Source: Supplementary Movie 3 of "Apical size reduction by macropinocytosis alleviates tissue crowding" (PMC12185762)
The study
The authors film the surface epithelium (epidermis) of living, anaesthetised Xenopus embryos, and use drugs, explants, external compression and simulations to study how an epithelium responds to crowding and mechanical stress.

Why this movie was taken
It is part of the basic description of the untreated embryonic epidermis, with no drug or compression mentioned. The embryo expresses Lifeact fused to a fluorescent protein (Lifeact-GFP in the methods for dextran imaging), which labels filamentous actin. It is bathed in medium containing fluorescent dextran (70 kDa TRITC-dextran, 0.125 µg/ml, in the methods), a tracer for extracellular fluid. Confocal microscopy. Three panels show the same field: left, merge with Lifeact in cyan and dextran in red; middle, Lifeact alone in white; right, dextran alone in white. One frame every 2 min; the printed clock runs from 0 to 150 min. No scale bar is visible in the frames seen, and the exact embryo stage is not given for this movie.

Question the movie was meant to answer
How does actin at the epithelial surface behave over time, and where and when does dextran signal appear relative to it?

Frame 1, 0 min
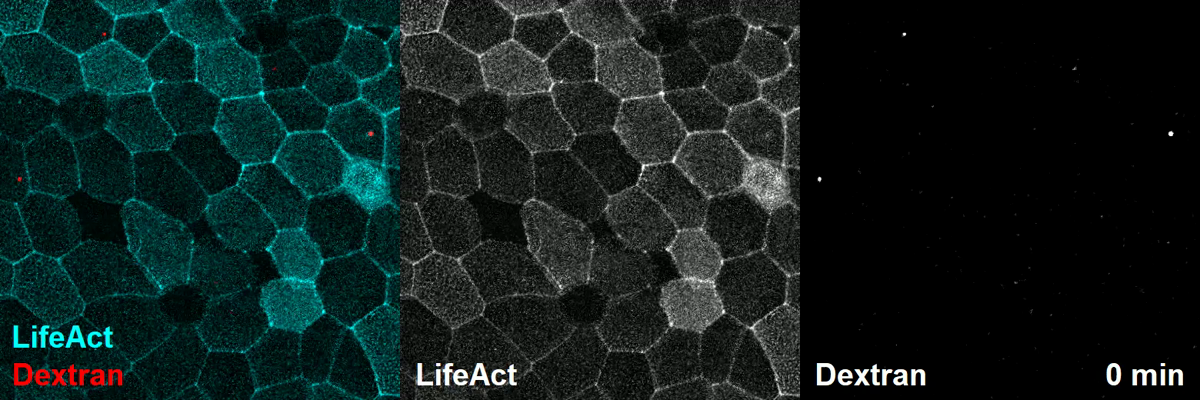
The surface epidermis of a Xenopus embryo is a sheet of tightly joined cells whose free apical faces meet the surrounding medium. In this tissue generally, most surface cells are mucus-secreting goblet cells, with multiciliated cells, ionocytes and small secretory cells among them. Beneath each membrane an actomyosin cortex carries tension, and belts of actin anchored at the junctions pass that tension between neighbours, while tight junctions limit passage of large solutes. A 70 kDa dextran is too big to cross an intact membrane, so it can enter only if cells engulf fluid, or slip between them if junctions leak. Filming it with Lifeact asks whether remodelling of surface actin accompanies either route.

At the start the sheet is continuous and looks quiet. Lifeact outlines polygonal cells, is strongest along junctions and where three cells meet, and forms a fine, grainy mesh across the apical cortex, with no obvious rings or large ruffles. A few cells, some of them small, have brighter apical signal; this could be denser actin or simply uneven reporter expression. Dextran appears only as scattered puncta and does not trace the junctions, so there is no sign of leakage. The brightest punctum lies within one cell's outline, but a single frame cannot tell an internalised vesicle from an aggregate stuck to the surface.

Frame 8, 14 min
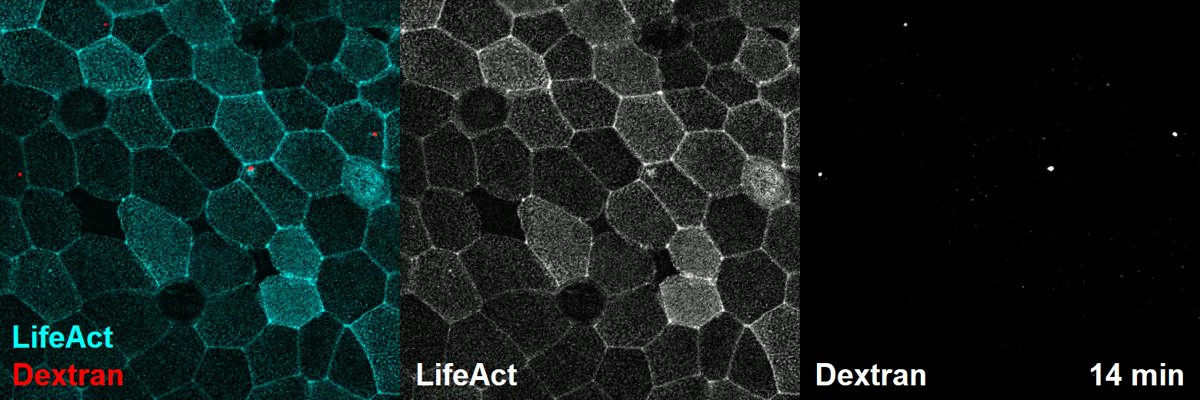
One surface cell has probably taken a large gulp of medium by macropinocytosis, in which an actin-rich membrane cup closes over extracellular fluid. By 2 min an F-actin ring has assembled at this cell's corner, against the junctions with its neighbours. At 4 min the ring is smaller, rounder and brighter, by 6 min it has filled in to a dense disc, and by 8 min that disc is loosening into a ragged patch. Actin polymerisation, perhaps helped by myosin, could drive this closure. While the ring closes, the rest of the same cell's apical mesh dims by about a third and is back by 10 min, as if cortical actin were lent to the cup. Dextran becomes visible only at 10 min, as a punctum where the ring closed, and stays there to 14 min while most of the actin disperses. This order fits fluid being sealed into a vesicle that then shrinks and concentrates its dye, although the shrinkage is a guess.

A purse-string closing a small wound could also make such a ring, but the cell keeps its outline and dextran neither fills it nor spreads along junctions, so wounding or a leak is less likely. The surrounding sheet barely changes.

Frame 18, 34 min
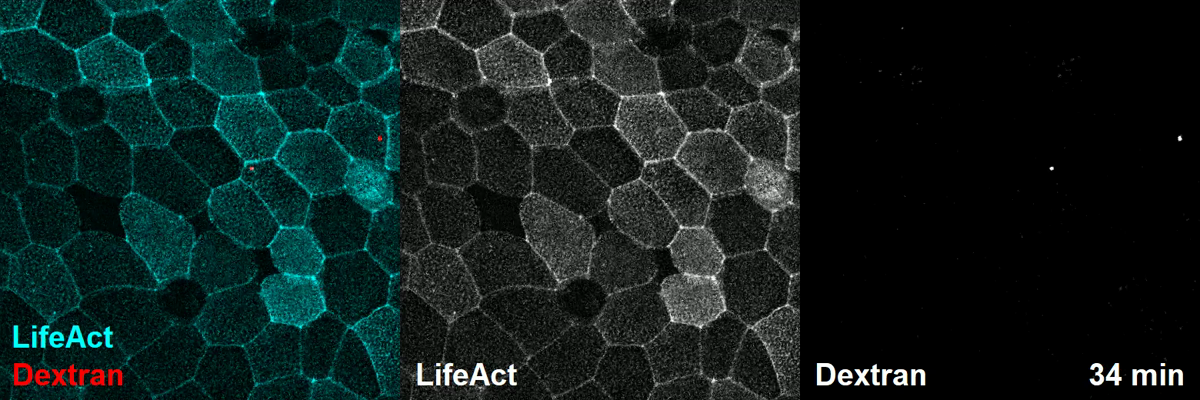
The cell that probably took up medium has finished the actin phase of the event, leaving its dextran behind without an actin coat. The remaining F-actin patch at its corner is gone by 18 min, and the apical mesh and junctions there look like those of the rest of the sheet. The dextran punctum stays close to the same corner through 34 min, flickering in brightness and ending smaller and dimmer. This fits a sealed macropinosome whose actin was needed only for closure. The vesicle may be shrinking, being processed or drifting out of the focal plane, and these frames cannot separate those options.

The punctum near the opposite edge of the sheet also persists, while two others fade, with no actin ring seen at any of them during this interval. No new large ring forms. Cells keep their neighbours and outlines, and dextran still does not trace the junctions, so the barrier appears intact and large uptake events look intermittent rather than continuous.

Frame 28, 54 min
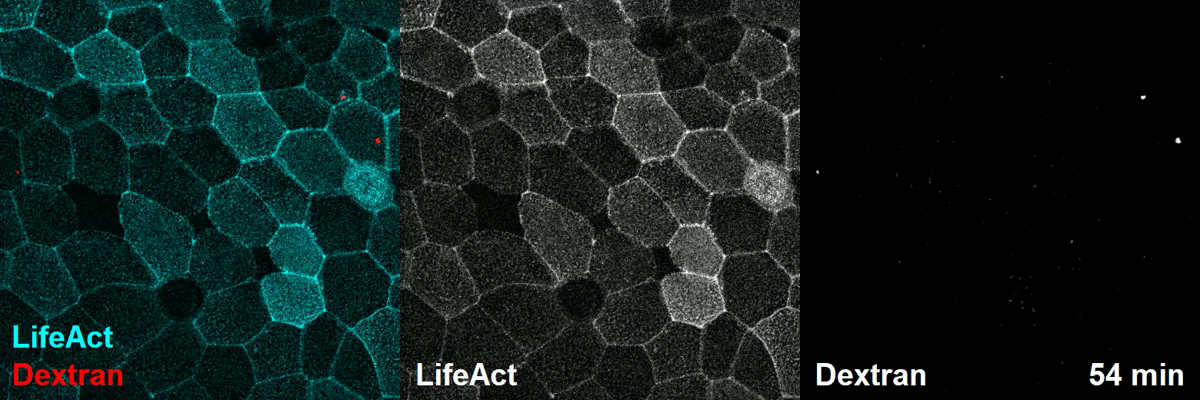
A second surface cell has now probably macropinocytosed, repeating the earlier order in a different cell: actin first, dextran later. Actin is first disturbed at this cell's corner at about 38 min, and by 40 min a bright arc runs along the junction there, with patches beside it. By 42 min a complete, wide F-actin ring has formed; it tightens at 44 min, fills in to a dense disc at 46 min and is a fading patch by 48 min. As before, the cell's remaining apical mesh dims while the ring is present and then recovers. Dextran appears there at 50 min as the actin fades, and persists at 54 min, again about 8 min after the ring. The similar timing suggests a stereotyped programme, with actin probably driving cup closure near junctions.

The open ring shows no dextran above the dark medium, so the later punctum probably reflects dye concentrated as the sealed vesicle loses water.

The first cell's punctum dims and flickers: it is missing at 50 and 54 min but plainly visible at 52 min. A vesicle moving in and out of the focal plane explains that better than degradation. Neighbouring outlines hold and dextran does not trace junctions, again arguing against a leak.

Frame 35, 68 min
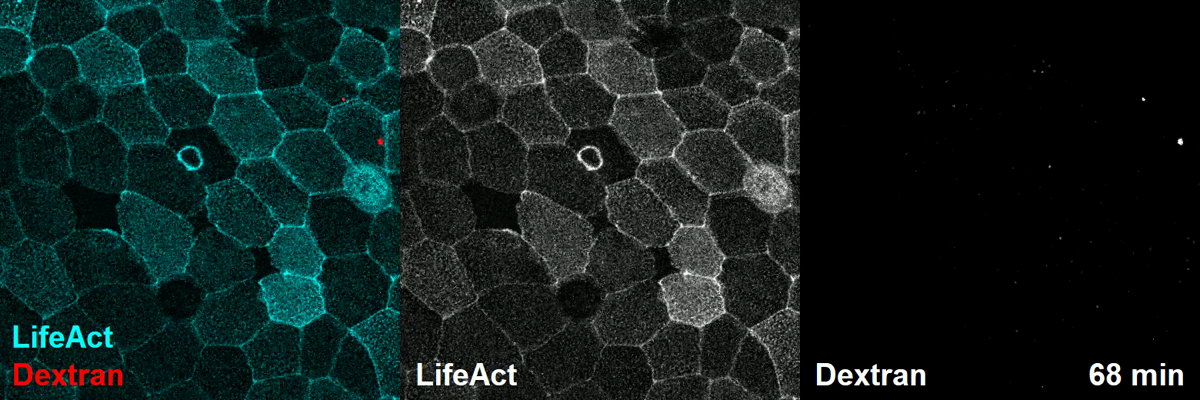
Two different actin events occupy the sheet: one cell divides, and another begins a probable macropinocytosis. The dividing cell is a single large polygon through 58 min. At 60 min it is indented from opposite sides, by 62 min a boundary separates two rounded daughters, and by 66–68 min a dense F-actin deposit sits on that new interface. This is cytokinesis; the deposit is probably the contracted ring or midbody with the first actin of the daughters' junction. Neighbours stay joined to both daughters and dextran does not collect at the furrow, so the barrier appears to hold.

The third macropinocytosing cell lies a few cells away. Its cortex looks ordinary at 64 min, but by 66 min a wide, irregular, beaded F-actin ring stands against the junction with one neighbour. By 68 min the ring is smaller, rounder and more continuous, consistent with the lip of a closing cup, still without dextran. The same cell's remaining apical mesh dims as the ring forms while its neighbours' mesh does not, as in the first two cells, so actin is probably redistributed into the ring, although an apex dipping out of focus could contribute.

The second cell's punctum shrinks and dims without an actin coat; the first cell's reappears faintly at 56 and 60 min. A brightening junction a few cells away is too ambiguous to call another event.

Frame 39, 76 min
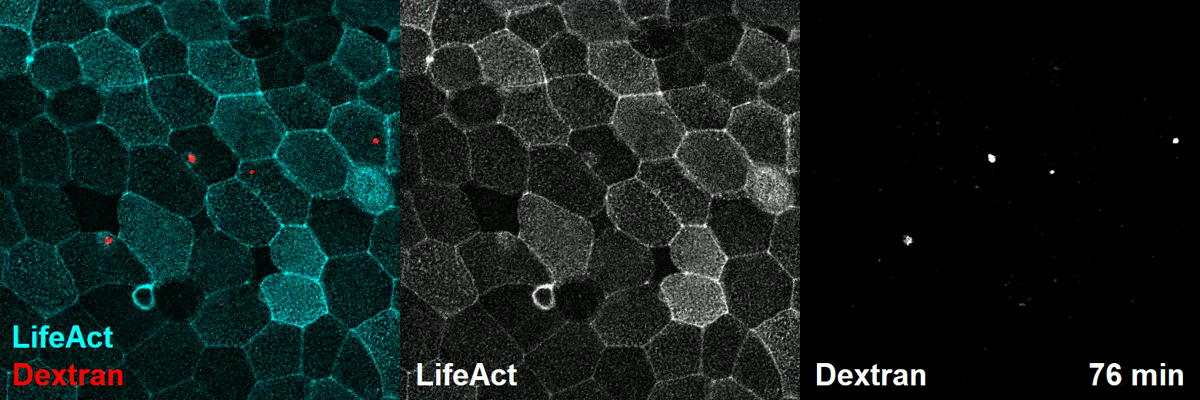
Three nearby surface cells are now passing through the same programme, staggered by a few minutes. The third cell's F-actin ring closes into a small loop within a patch at 70 min, is a diffuse patch by 72 min and has mostly dispersed at 74 min. Dextran first shows there at 74 min as a small irregular cluster, then becomes brighter and more compact at 76 min. That brightening as actin leaves supports dye concentrating in a sealed macropinosome, though vesicle fusion or movement into focus could contribute.

A fourth cell forms a ring at 70 min, where its junction had brightened at 68 min, tightens it around a central spot by 74 min, and carries dextran by 76 min. Beside it, in an adjoining cell, a fifth ring appears at 74 min near a junction that brightened at 72 min. It is tightening at 76 min, with no dextran yet.

This clustering could reflect a shared local trigger or chance. The first cell's punctum, barely visible for the past hour's end, is bright again from 72 min at its old corner with no new ring, so it is probably the same vesicle returning to focus rather than a new uptake. The dense actin deposit between the recently divided daughters persists. Junctions hold, and dextran stays out of them.

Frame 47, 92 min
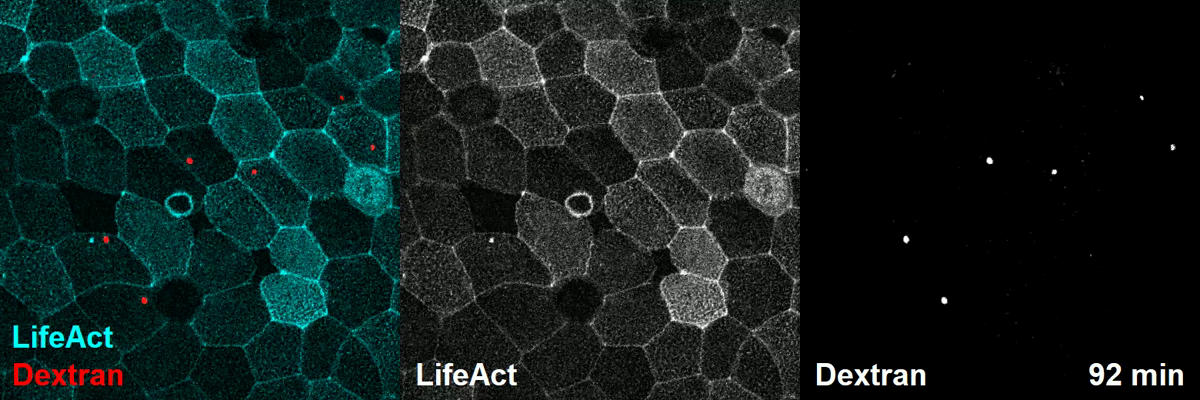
The fifth cell has completed its probable macropinocytosis, and another cell has begun. The fifth ring gains a bright central F-actin focus at 78 min, still without dextran. This could be the lips of the cup meeting at the middle, or actin on its membrane seen in section. By 82 min most of that actin has gone and dextran marks the site, remaining through 92 min.

The third and fourth cells' dextran changes from coarse or speckled deposits to compact, round puncta that persist without actin coats. Small vesicles may be fusing or losing fluid.

At 90 min a faint, irregular ring appears in a sixth cell, strongest against one junction. By 92 min it is smaller, rounder and more even, with no dextran yet, so closure is under way. Elsewhere, actin along one junction splits into two lines at 82 min and frays through 86 min, then recovers by 90 min without an obvious ring. This may be an aborted ruffle or brief junction remodelling. Dextran still does not trace junctions.

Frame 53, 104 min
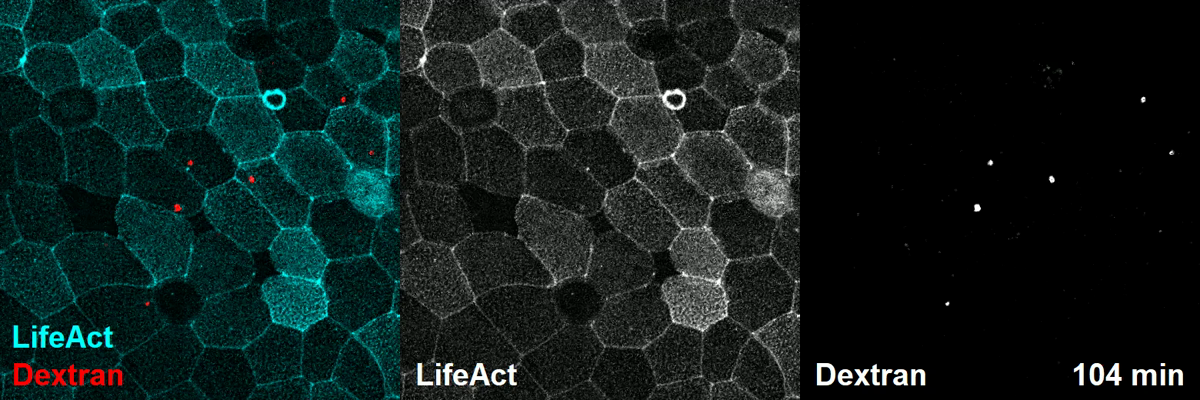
The sixth cell has finished its probable macropinocytosis, and a seventh cell is now closing a cup. The sixth cell's F-actin ring tightens and thickens at 94 min, then weakens at 96 min around a central focus. The fifth cell made a similar focus, so this may be a regular closure step, perhaps the cup's lips meeting. Dextran first appears as faint specks at 98 min, with only traces of actin left. It becomes bright and irregular at 100 min, then compacts, consistent with small compartments fusing or a sealed vesicle losing fluid.

In the seventh cell, actin brightens at a tricellular corner at 100 min. By 102 min it forms an angular ring fitted against that corner, which is rounder, smaller and brighter by 104 min, still without dextran. This rounding suggests tension around the rim, probably from actomyosin, although polymerisation could contribute.

One older punctum persists to 102 min but is gone at 104 min, and another dims; degradation, transport or focus could explain either. Junctions remain continuous and free of dextran.

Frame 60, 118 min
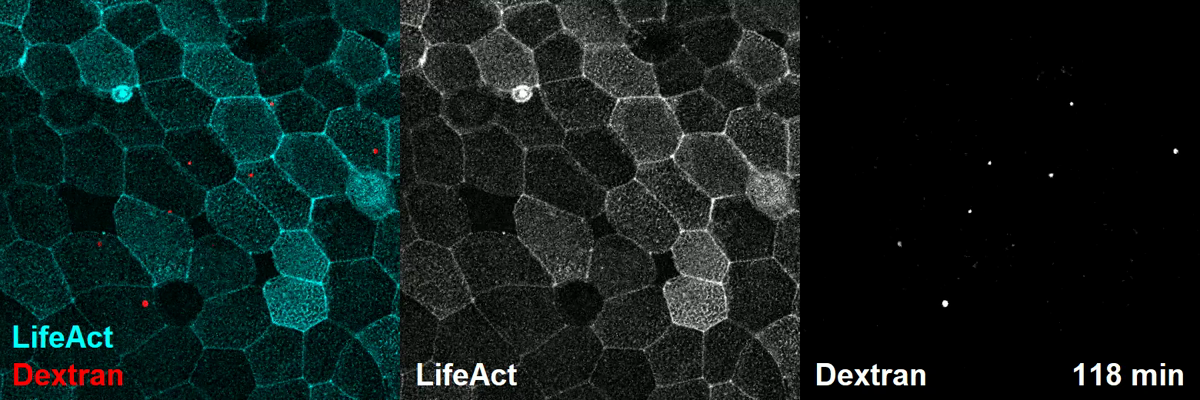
The seventh cell has completed its probable macropinocytosis, and an eighth is now closing a cup. The seventh cell's F-actin ring tightens around a small central gap at 106 min and fills in to a dense patch by 108 min. Dextran appears at 110 min as an irregular deposit at the same corner, 8 min after the ring, while the last actin disperses, and it stays there through 118 min.

In the eighth cell, actin first thickens along one junction at 112 min. A wide, beaded ring stands against that junction at 114 min, becomes smaller and more continuous at 116 min, and tightens around a central focus by 118 min, still without dextran. The repeated focus strengthens the idea of a regular closure step, perhaps the lips meeting or actin on the cup's inner membrane. Starting along a junction suggests that junctional actin or local tension favours cup assembly, though neither is measured here.

Older puncta behave differently. The sixth cell's shrinks over several frames from 108 to 116 min, which suits loss of fluid or contents. The fourth cell's comes and goes between frames, and the fifth cell's dips and then returns brighter, which suits movement through the focal plane. Dextran still does not trace junctions.

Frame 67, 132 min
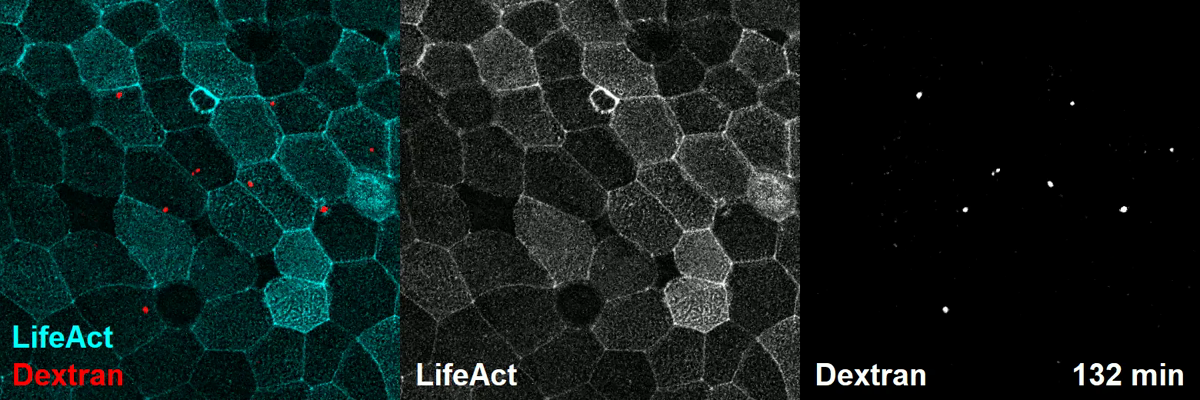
The eighth and ninth cells complete probable macropinocytosis, while a tenth begins. The eighth cell's F-actin collapses from a ring with a central focus to a fading patch by 120 min. Dextran appears there at 122 min and persists after the actin has gone.

In the ninth cell, a junction already bright at 118 min gains a thin, open ring at 120 min. The ring is narrower and thicker at 122 min, with a paler outer rim, and has faded around a central focus by 124 min, still without dextran. Rapid closure and disassembly suggest tightly coupled actin assembly and turnover. At 126 min, only 6 min after the ring, a large, mottled dextran deposit fills the site; it is rounder at 128 min and about half that area by 130–132 min, consistent with small compartments fusing, fluid loss or focal drift. A faint actin loop lingers, perhaps a thin residual coat or a distorted cortex.

The tenth cell shows an angular ring against a corner at 132 min, where junctional actin had brightened slightly at 130 min. The third cell's punctum now resolves into two specks, so vesicles may be dividing or separating. Between the divided daughters, the dense actin deposit has spread into an ordinary-looking length of junction. Junctions remain free of dextran.

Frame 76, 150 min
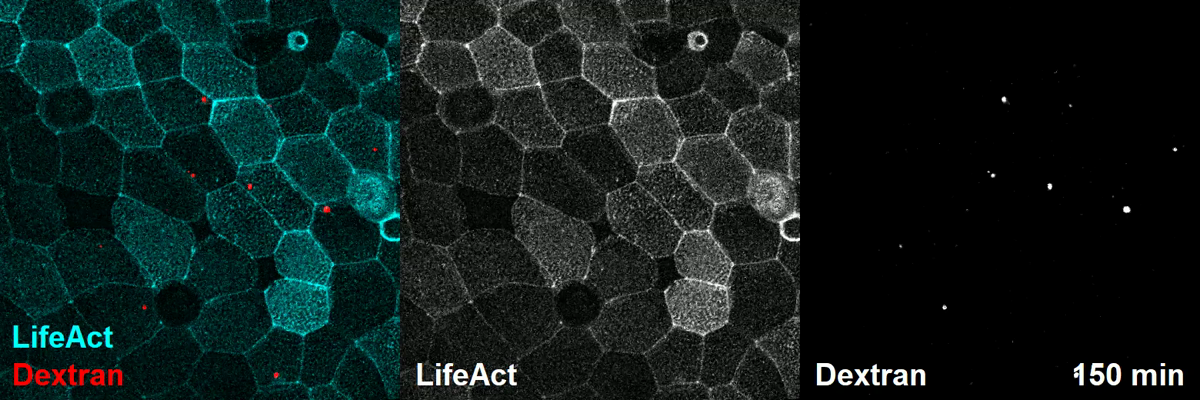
The tenth and eleventh cells complete probable macropinocytosis, and two more cells are closing cups as the movie ends. The tenth cell's F-actin ring has contracted around a central focus by 136 min and is fading at 138 min. An irregular dextran deposit appears there at 140 min and is compact by 144 min. The eleventh cell, near the field's edge, has an open ring at 136 min that tightens around a focus by 140 min; by 144 min dextran has replaced it. Both cells' remaining apical mesh dims while the ring is closing and recovers afterwards, as in every completed event, so the whole apex seems to take part.

A twelfth ring shrinks and thickens between 148 and 150 min in a dim cell, not obviously against a bright junction, so junctional actin may favour cup assembly without being required. Where a junction brightened at 148 min, a thirteenth ring stands at 150 min. Neither carries dextran yet.

Ring-to-dextran delays have been 6–8 min in all eleven completed events, supporting a stereotyped programme. The eighth cell's punctum shrinks away and the seventh's dims, by processing, transport or focal drift, yet the first cell's vesicle still seems to be present 140 min after it formed. Junctions remain dextran-free, so uptake apparently proceeds within an intact barrier.

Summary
The embryonic epidermis is a sealed sheet whose apical F-actin cortex and junctional actin hold tension. From it, individual cells probably take up medium by macropinocytosis. In each event, F-actin assembles into a ring, usually against a junction or corner. The ring contracts over about 6 min, often gains a central focus, and disperses, while the rest of that cell's apical mesh dims by roughly a quarter and then recovers. Dextran appears at the same site 6–8 min after the ring and persists without a lasting actin coat. Puncta often compact or flicker; the first cell's seems to last to the end.

The sheet was quiet at 0 min. One cell formed a ring at 2 min and a second at about 40 min. One cell divided at 60–64 min, leaving a dense actin deposit that spread into a new junction. From 66 min rings became frequent, with three nearby cells overlapping at 70–76 min. By 144 min eleven different cells had completed the sequence, and two more rings were open at 150 min. Neighbours kept their contacts and dextran never traced junctions, so I saw no sign of a leak or extrusion.

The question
Surface actin is mostly stable, interrupted by brief rings in single cells and by one division; dextran follows at the ring site as the actin disperses. The movie answers this order and location clearly. The first event (2–10 min), third (66–76 min), eighth (114–122 min) and tenth (132–140 min) show it best. At 76 min, one ring is still without dextran while nearby earlier sites already carry it; by 82 min that site has dextran too.

The movie only partly answers how dextran enters. Macropinocytosis fits best, but without membrane labelling or depth views the moment of sealing is not seen. In the untreated-control (DMSO) panel of a companion movie, the side view shows an actin cup and then a dextran punctum beneath the apical surface, which supports internalisation. A few puncta were present before any ring, so other origins remain possible for those. The movie does not show what triggers rings or what they do for the tissue.

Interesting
First, the whole apex seems to take part. In all eleven completed events the cell's own mesh dimmed with the ring while other cells' did not, and most well-outlined event cells were about 5% smaller apically after the ring had gone, partly recovering within the next half hour. Actin and membrane may be drawn into the cup; confidence is moderate, since a dipping apex could mimic part of this. Three-dimensional imaging with a membrane marker would test it. A companion movie shows active myosin II on the ring, outlasting the actin, so contraction probably helps closure; local myosin inhibition would test that.

Second, only two events began before 66 min, and eleven in the following 84 min. Development, crowding (one division just preceded the rise), anaesthesia or light exposure could raise the rate. Confidence is low from one field; many embryos should be imaged with different light doses and delayed starts, while measuring cell area.

Third, open rings show no visible dextran, yet later puncta are bright, sometimes changing from speckled to compact. Sealed vesicles may lose water and concentrate the dye, as macrophage macropinosomes loaded with 70 kDa dextran do when sodium and chloride leave (PMC9203271), or small ones may fuse. Confidence is moderate. Fast three-dimensional imaging, measuring vesicle volume and total dextran, would separate these from focal movement; blocking ion channels would test water loss.

